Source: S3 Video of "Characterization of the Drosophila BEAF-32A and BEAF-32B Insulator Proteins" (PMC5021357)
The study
BEAF-32A (32A) and BEAF-32B (32B) are Drosophila DNA-binding insulator proteins made from one gene; they differ only in their N-terminal 80 or so amino acids, which contain the DNA-binding domain. The authors map how BEAF subunits interact, test which parts are needed in flies, and film tagged proteins in living embryos.

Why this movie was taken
To compare the two proteins directly in the same syncytial embryo, in which nuclei divide in a shared cytoplasm. The embryo carries 32A-EGFP and 32B-mRFP transgenes under BEAF's own regulatory sequences, plus a wild-type BEAF gene. By colour, the left panel (green) is 32A-EGFP and the right panel (red) is 32B-mRFP, showing the same field. There is no separate DNA, membrane or spindle marker. Live confocal microscopy, 40x oil objective. The clock runs from 000 to 3680 with no printed unit; seconds, at one image every 20 s (about 61 min), fits the methods and frame count. No scale is given. Many file frames are repeats.

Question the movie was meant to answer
Where is each protein during the cell cycle, does its location change, and do the two proteins behave alike or differently?

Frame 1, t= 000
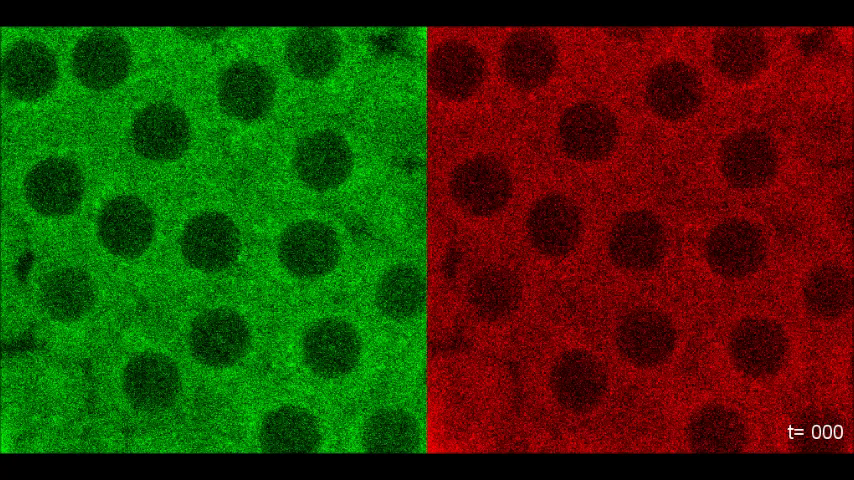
This is an early Drosophila embryo, a syncytium whose nuclei share one cytoplasm and divide nearly in step, alternating brief S phases with mitoses. In other work, maternally supplied proteins largely run these cycles, and nuclear proteins must be imported again after each division. BEAF-32A and 32B share a C-terminal region through which subunits can associate, but their different N-terminal DNA-binding domains could give them different chromatin partners or timing. Filming 32A-EGFP and 32B-mRFP around the same nuclei tests whether they enter, bind and leave together.

The embryo now appears to be in interphase: its nuclei are round, smooth-edged, separate and of similar size, with no visible mitotic figures. Their wide spacing suggests one of the cortical cycles before the last syncytial division, though without a scale I can't name the cycle. Both proteins sit mainly in the shared cytoplasm, probably as a maternal pool, and the same nuclei stand out as regions depleted of 32A and 32B. That is striking for DNA-binding proteins. Import may be slow or just beginning, or the proteins may be held in the cytoplasm. The weak, grainy nuclear signal could be a little imported protein or background, and no chromatin-bound foci are resolved. So far the two behave alike.

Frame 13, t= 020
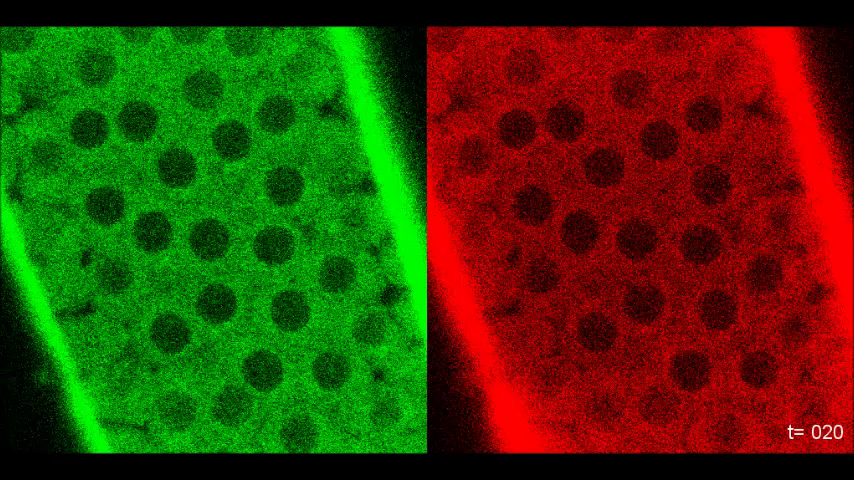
The embryo stays in the same interphase, and nothing biological has visibly changed in this step. The nuclei keep their relative arrangement and look smaller and closer together only because the view has zoomed out, so they haven't shrunk or divided. Both 32A and 32B still fill the shared cytoplasm and remain depleted from the same round nuclei, so neither protein shows detectable net import over this step.

The wider view now takes in the embryo's sides, with only about half a dozen nuclei across this optical section, which fits a cortical cycle before the last syncytial division. Fainter nuclei toward the margins are probably cut off-centre where the surface curves, rather than importing BEAF ahead of their neighbours. The intense rim in both channels is probably autofluorescence of the vitelline membrane, the eggshell layer around the embryo, and shouldn't be read as BEAF at the cortex. Small irregular gaps in the cytoplasm may be yolk or lipid that excludes both proteins.

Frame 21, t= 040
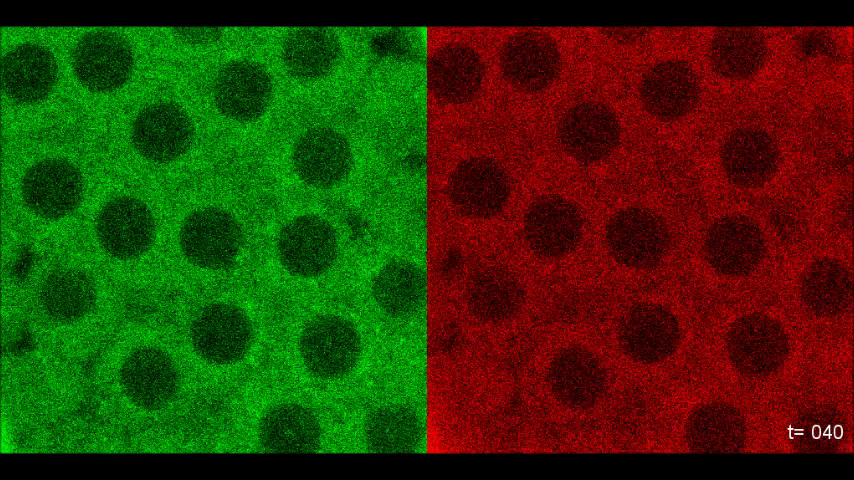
The embryo is still in interphase, with no net import of either protein detectable over 40 clock units. The same nuclei keep their arrangement; they look larger only because the view has zoomed back in, since their diameters and spacing have grown by about the same factor. None has elongated, lost its smooth outline or divided.

The sustained depletion of 32A and 32B shows that the nuclear envelopes are still working as barriers. Each tagged subunit should be close to 60 kDa, and BEAF subunits associate into larger complexes, so they probably cross nuclear pores poorly without active import. Slow import, cytoplasmic retention or prompt export could each keep the nuclei low, and this movie can't yet separate them. No chromatin foci stand out from the grain in either channel, so 32A and 32B still behave alike. The next mitosis will be informative, because envelope breakdown should let the cytoplasmic pool reach the chromosomes.

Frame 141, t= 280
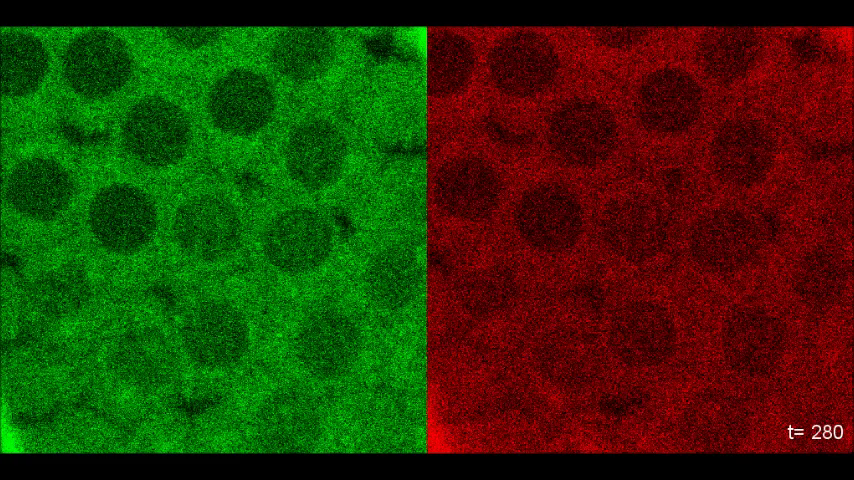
The nuclei are entering mitosis, and their envelopes have begun to lose their barrier function. Until about 240 they stayed depleted of both proteins while swelling slightly, by roughly a tenth in diameter without moving apart. That is probably import of other nuclear proteins and water as they prepare to divide. Then, within about 40 clock units, 32A and 32B flooded in together.

The timing is graded across the shared cytoplasm: nuclei on one side of the field have almost reached the cytoplasmic level, those midway are partly filled, and those opposite are still dark. This fits a mitotic wave, which in other work is driven by spreading Cdk1 activity. Partly filled nuclei keep their size and outline, so a focus change is unlikely. Sudden entry to near parity, without overshoot, suggests diffusion through leaky envelopes rather than active import, and weakens the earlier idea that import was just beginning. No chromosome enrichment is visible yet.

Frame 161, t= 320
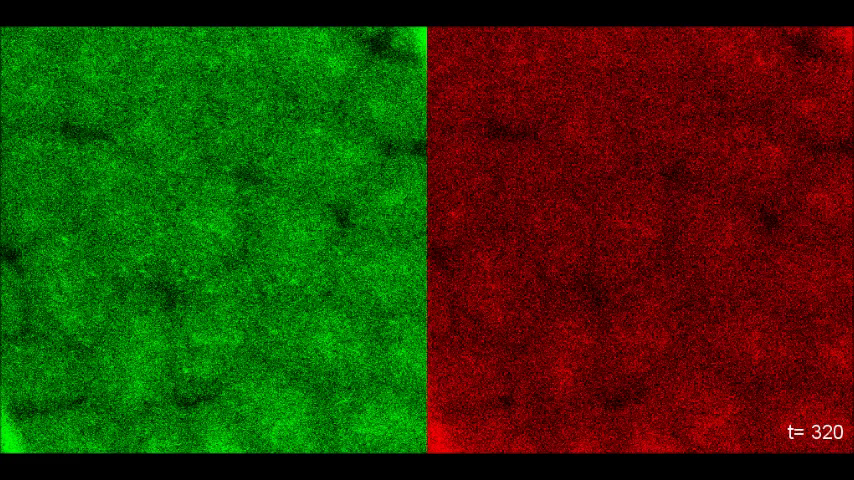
The mitotic wave has now crossed the whole field, and nuclear exclusion of both proteins has ended. At 300, nuclei on the leading side had already merged with the cytoplasm, while those on the trailing side were still faintly dark; by 320 these too have filled. The envelopes are therefore probably permeable everywhere. Drosophila syncytial mitosis is known to be semi-open, with the envelope rupturing mainly near the spindle poles, which would be enough for this mixing.

Several former nuclear sites, mostly on the leading side, are now slightly brighter than their surroundings in 32A, with similar but noisier patches in 32B. This goes a little beyond simple equalisation. Chromosome binding is one possibility, and one patch is drawn out into a short band. The patches are broad and weak, though, so soluble protein filling a spindle region free of yolk and organelles would fit as well. No clear chromosome arms or plates are resolved, and 32A and 32B still behave alike.

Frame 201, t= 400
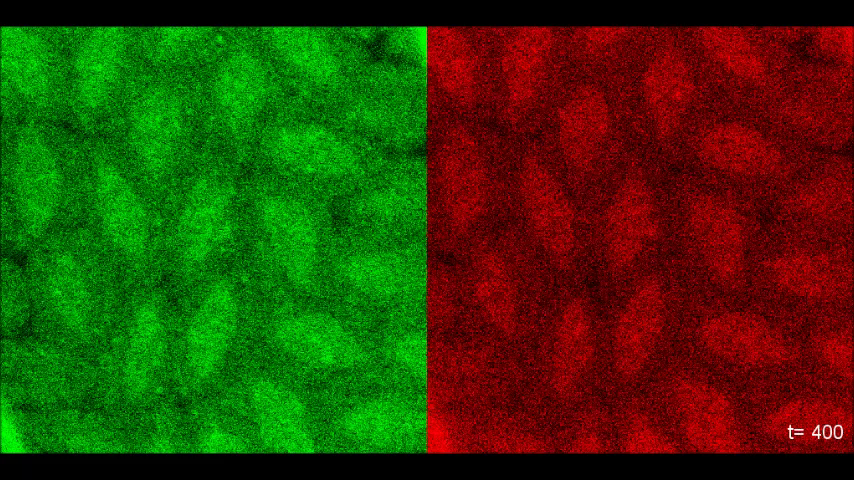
The nuclei are now in mitosis, and 32A and 32B are concentrating together in what are probably the spindle regions. At 340 the former nuclear sites were broad, rounded patches, clearest on the wave's leading side. By 360 nearly all had brightened into ovals, and by 400 many had tapered into lens shapes with two pointed ends, lying along the surface at varied angles. This fits spindles organising through prometaphase toward metaphase; no set has visibly separated.

Both proteins fill these shapes fairly evenly, without a narrow bright plate across the middle, so the chromosome-binding idea from 320 is weakened, though a small bound fraction could be hidden. In other work, membranes around syncytial spindles exclude organelles while soluble proteins accumulate inside. That could produce this enrichment, as could weak binding to microtubules or a spindle matrix; without a tubulin marker, I can't choose. The matching shapes show no difference between 32A and 32B.

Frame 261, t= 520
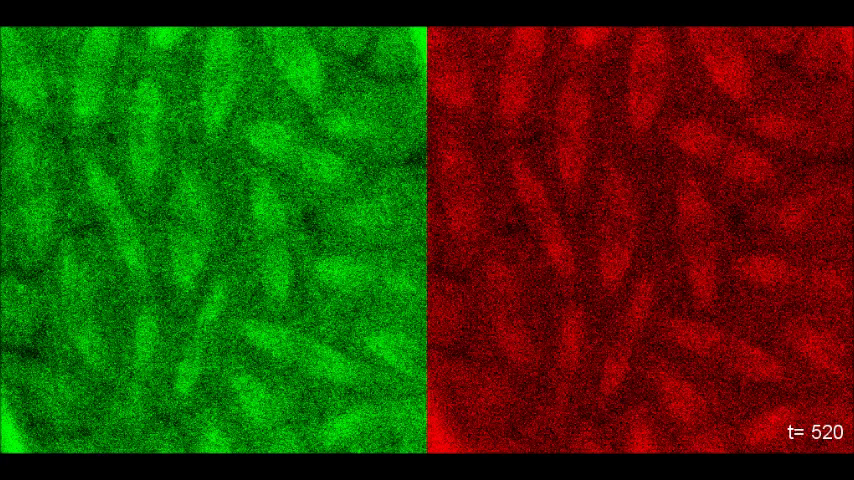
The nuclei have moved from metaphase into anaphase, and 32A and 32B are being divided between the two halves of each spindle. Up to 480 the lens-shaped spindle regions mainly narrowed and sharpened, probably while chromosomes were aligning. By 520 many have lengthened, some by about a quarter, and thinned at the middle into paired lobes. This abrupt change fits anaphase: in other work, APC/C triggers cohesin cleavage, and motors then push the poles apart. Several spindles are still single ovals, so the division is not perfectly simultaneous, as expected from a mitotic wave.

Both proteins fill broad, tapering lobes without a resolved chromatid bar in either. They could be following the separating chromosomes, but soluble or weakly held protein in a spindle compartment pinching at its midzone would also fit. The waist is noisier in 32B, but the matching lobes give no clear sign that the two proteins differ.

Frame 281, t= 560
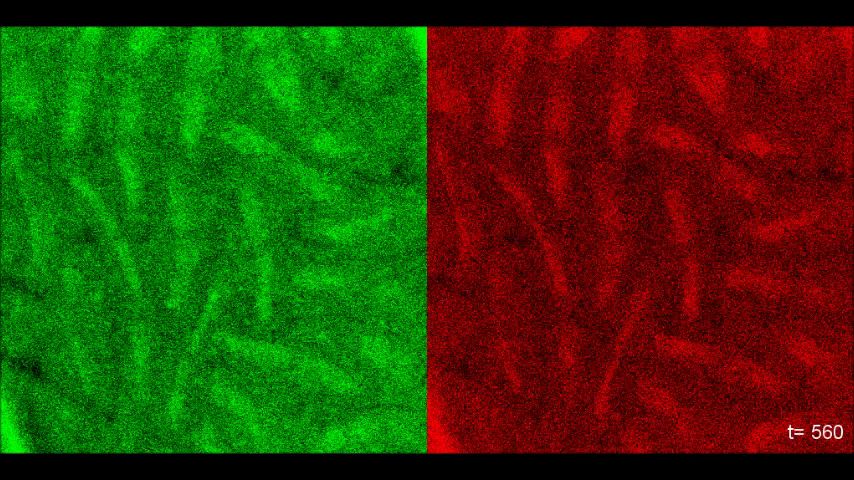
The dividing nuclei are carrying on through anaphase, probably into late anaphase or early telophase, as their spindles stretch and collapse sideways. The clearest ones are about 15% longer than at 520 and much slimmer. Some now form long, gently curved strands, perhaps bent by crowding from neighbours. This fits anaphase B, in which, in other work, kinesin-5 slides midzone microtubules apart as the poles separate. Other spindles remain short and broad, so progress is still uneven, though tilt could exaggerate this.

In several spindles, 32A and 32B run as continuous strands through the midzone instead of collecting as two compact masses at the ends. Separating chromatids should leave a gap there, so most of the enriched protein is probably in the spindle compartment rather than on chromosomes. The thinning suggests that this compartment is shrinking and its protein returning to the cytoplasm. No dark daughter nuclei have appeared, so renewed exclusion isn't yet evident. The two proteins still match.

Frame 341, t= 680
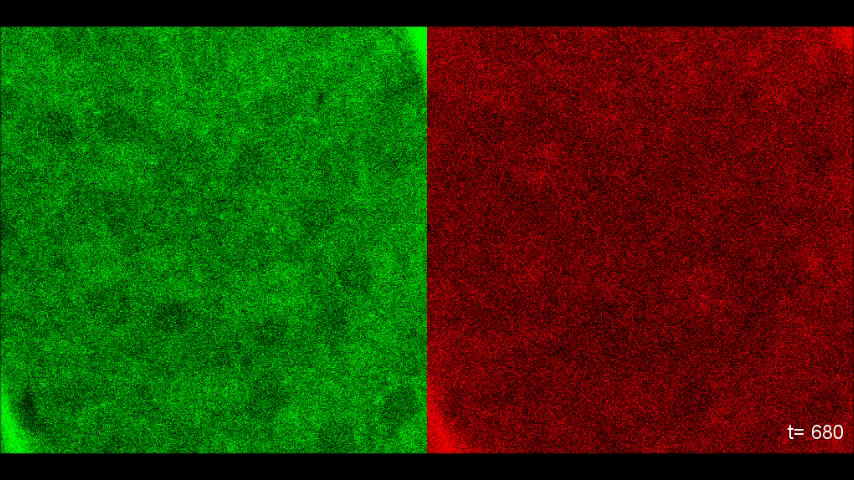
The nuclei are leaving mitosis: the spindle compartments have broken down, and new nuclei are starting to exclude 32A. By 600, many stretched strands had broken into compact spots, some in rows of two or three. These could be protein at the daughter ends plus a midzone remnant, typical of telophase, but without DNA or tubulin markers I can't assign each spot. The spots faded by 620, lasting longer on one side as expected from a mitotic wave, and by 640 both proteins were almost evenly mixed.

At 680, faint round areas low in 32A have appeared, probably daughter nuclei whose re-formed envelopes again restrict entry. Diffusion alone would not empty them, so the chromatin probably excluded 32A as the envelopes closed, or the nuclei then grew by importing other proteins. Matching areas are barely resolved in 32B. That could be the first difference between the two, with 32B entering or staying in nuclei more readily, but this channel is dim and noisy, so it needs confirming as the nuclei grow.

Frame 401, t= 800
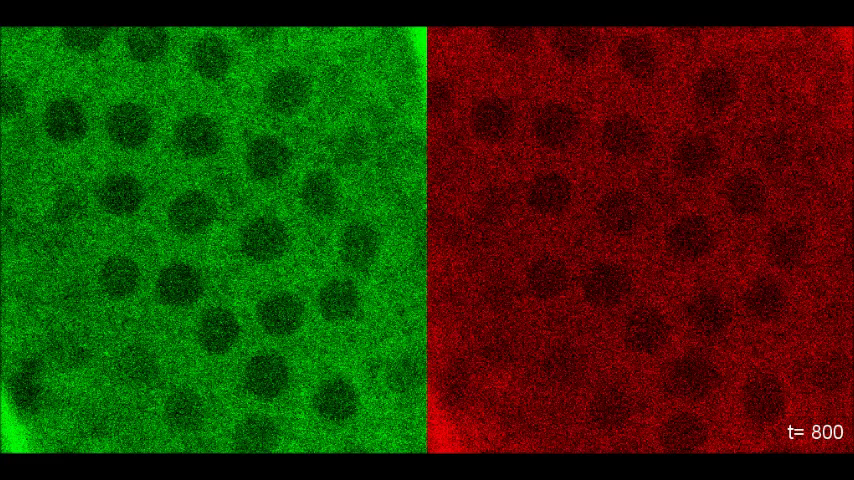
The embryo has finished this division and is back in interphase: the daughter nuclei have re-formed as round compartments that exclude both 32A and 32B. The nuclei clear fastest at first, with 32A going from about 18% below the cytoplasm at 680 to about 31% below at 720, as vague pale-edged areas become dark, well-defined discs. Clearing then slows, reaching about 40% by 800. The envelopes are probably sealing while the nuclei swell by importing other proteins, diluting any BEAF trapped inside. Export could add to this, and some nuclei may also be rising into the focal plane, since close neighbours become clear at different times.

The same nuclei are now dark in 32B, which lags slightly while the nuclei are small, at about 11% below the cytoplasm at 680 and 26% at 720, but is nearly level with 32A by 800. Nearly every nucleus shows this brief lag, so noise alone doesn't explain it, but blur across small nuclei could. It may mean that 32B leaves or is diluted a little later. Neither protein shows chromatin foci or net import. In other work, syncytial nuclei start replicating DNA almost immediately after mitosis, so these may be doing so with little nuclear BEAF. The full cycle of exclusion, mixing, spindle enrichment and renewed exclusion looks shared by both proteins.

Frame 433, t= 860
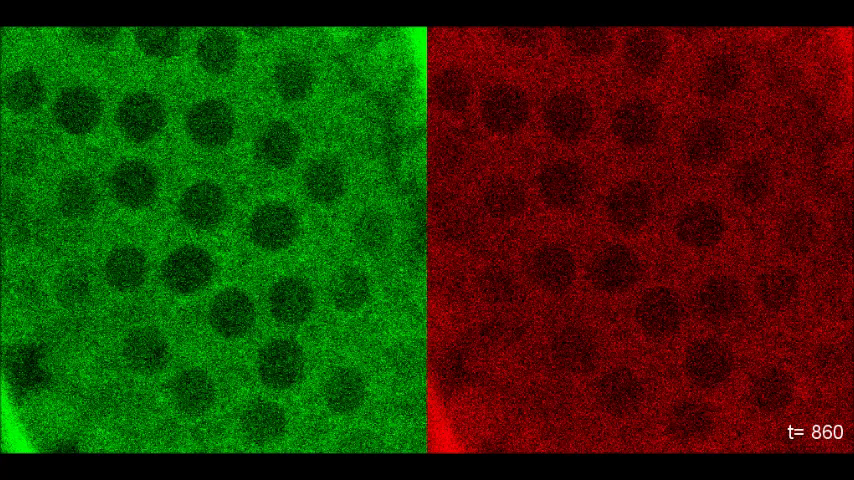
The nuclei stay in interphase, keeping both 32A and 32B out. Those in the middle of the field have slightly sharper, fuller outlines, and a few are a little wider. This probably reflects continued import of other proteins before the next mitosis, though the change is small enough for a focus shift to contribute.

The nuclei also move together by about a quarter of a nuclear diameter, keeping their neighbours. Those on the side they move toward grow fainter, while pale ones on the opposite side become clearer, in both channels. This fits nuclei passing over the curved surface and through the optical section, whether by cytoplasmic flow or a slight roll of the embryo, rather than importing BEAF on one side and expelling it on the other. It supports the earlier idea that focal depth affects when nuclei appear. About three minutes after exclusion returned, neither protein shows net import or foci, and the two still match.

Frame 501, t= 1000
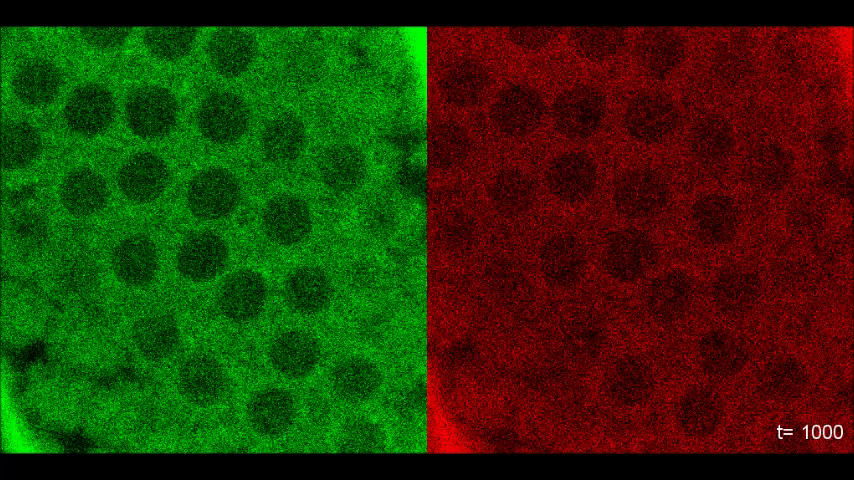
The embryo is still in interphase, and its nuclei keep excluding both 32A and 32B, but the exclusion has passed its deepest point. Both proteins are lowest at about 900–920, when the tracked nuclei hold roughly half the cytoplasmic level, and each then regains a few percent by 1000, 32B slightly more than 32A. This could be the start of slow import, but the change is small, and a shift in focal depth could contribute. Several central nuclei grow by a few percent without dividing, probably by importing other proteins, as in the previous interphase.

The nuclei keep their neighbours and drift in the same direction, now more slowly. Those ahead keep fading while some behind become clearer, which strengthens the idea of movement through a curved optical section. Irregular gaps in both proteins also spread near the embryo's margin, probably where the section meets yolk-rich cytoplasm.

Any nuclear gain of BEAF is far slower than the flooding at mitotic entry, and the envelopes show no sign of opening. Some outlines are vaguer in 32B, partly from its noise.

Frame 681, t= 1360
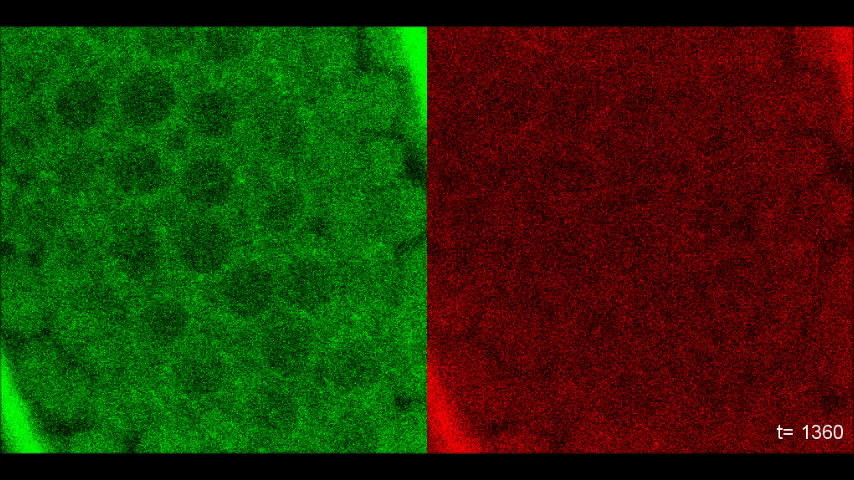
The embryo remains in interphase, but its nuclei are gradually losing their deficit of BEAF, and 32B is evening out ahead of 32A. At 1040 the same nuclei are about 44% below the cytoplasm in 32A and 38% below in 32B; by 1360 these deficits are about 29% and 12%. The 32B discs weaken steadily and are almost indistinguishable by 1360, while the 32A discs stay clear. No spindles or divisions appear.

This slow change over several minutes differs from the rapid flooding at mitotic entry, so slow import fits better than envelope rupture. Leaky envelopes should admit both proteins similarly. 32B may be imported faster or retained more by chromatin through its own DNA-binding domain, although no foci are visible. A slow drift of the section toward the embryo surface, suggested by the vitelline membrane closing in on both sides, would soften both proteins' discs and could account for part of the fading in 32A. It cannot explain why 32B loses its deficit so much faster in the same nuclei. Bleaching should dim nucleus and cytoplasm alike, so it wouldn't erase the contrast.

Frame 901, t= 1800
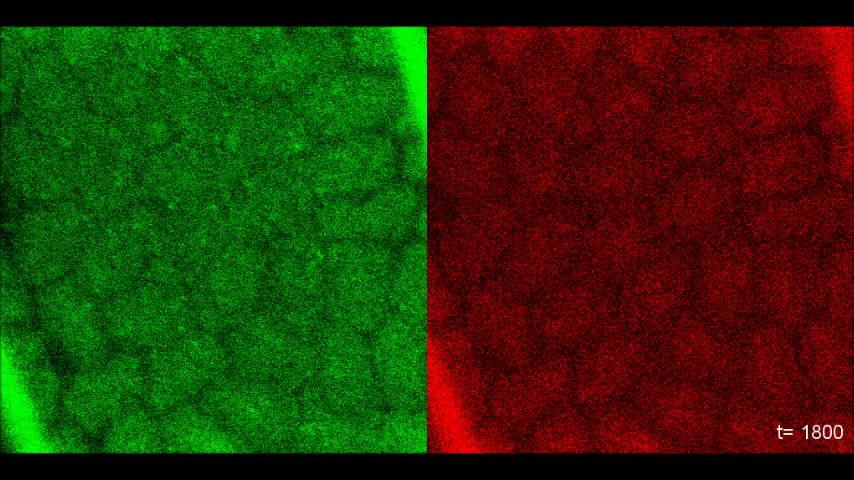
The nuclei keep 32A partly out through the rest of a long interphase, while 32B becomes fully level. The 32A deficit eases from about 29% at 1360 to about 22% near 1500, then deepens slightly to about 26% by 1680–1720, so its slow rise stops. In 32B the same nuclei match the cytoplasm within a few percent from about 1500 onward, although gaps near the margin remain visible in that channel. The gap between the proteins is thus largest late in interphase, which fits slow 32B import or retention and isn't explained by focus, because both proteins are read in the same nuclei.

The 32A exclusion then collapses, to about 17% at 1760 and 8% at 1780, and is gone by 1800. This is as quick as the flooding before the previous mitosis, so the envelopes have probably opened again at mitotic entry. A shift to a section above the nuclei could add to it, and no spindles are visible yet. By 1800 the whole field is divided into polygonal domains, outlined by dark borders in both proteins and spaced roughly like the nuclei. These are probably surface buds of cytoplasm, separated by membrane furrows that in other work deepen at mitosis and keep neighbouring spindles apart (PMC4359736). The marginal gaps I attributed to yolk are therefore more likely furrows.

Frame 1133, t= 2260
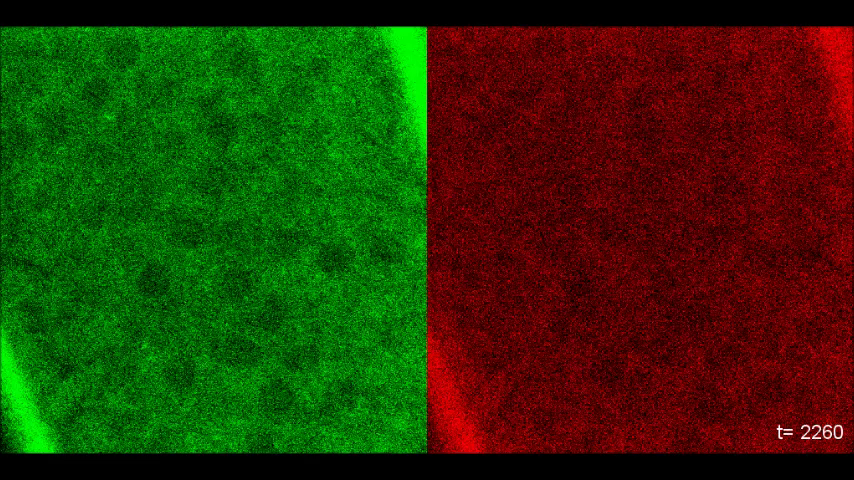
The nuclei have gone through a second mitosis, so the loss of 32A exclusion at 1800 was probably envelope opening rather than a shift of section. By 1880, 32A and 32B fill oval spindle regions, each inside a dark-bordered domain, as expected if furrows keep neighbouring spindles apart. The ovals narrow by 2020 and become long, slender strands by 2100, consistent with anaphase B. Neither protein forms a resolved chromosome plate, which again favours enrichment in the spindle compartment.

By 2180 both proteins have mixed back into the cytoplasm, with a few strands and borders lingering on one side. Most borders are gone by 2260, probably because the furrows have retracted. Small discs low in 32A now mark re-forming daughter nuclei. A few of the same sites are faintly dark in 32B, so its levelling in late interphase seems to have been reset by mitosis. That fits slow import starting again each cycle, and argues against bleaching alone having erased the contrast, though 32B remains noisy.

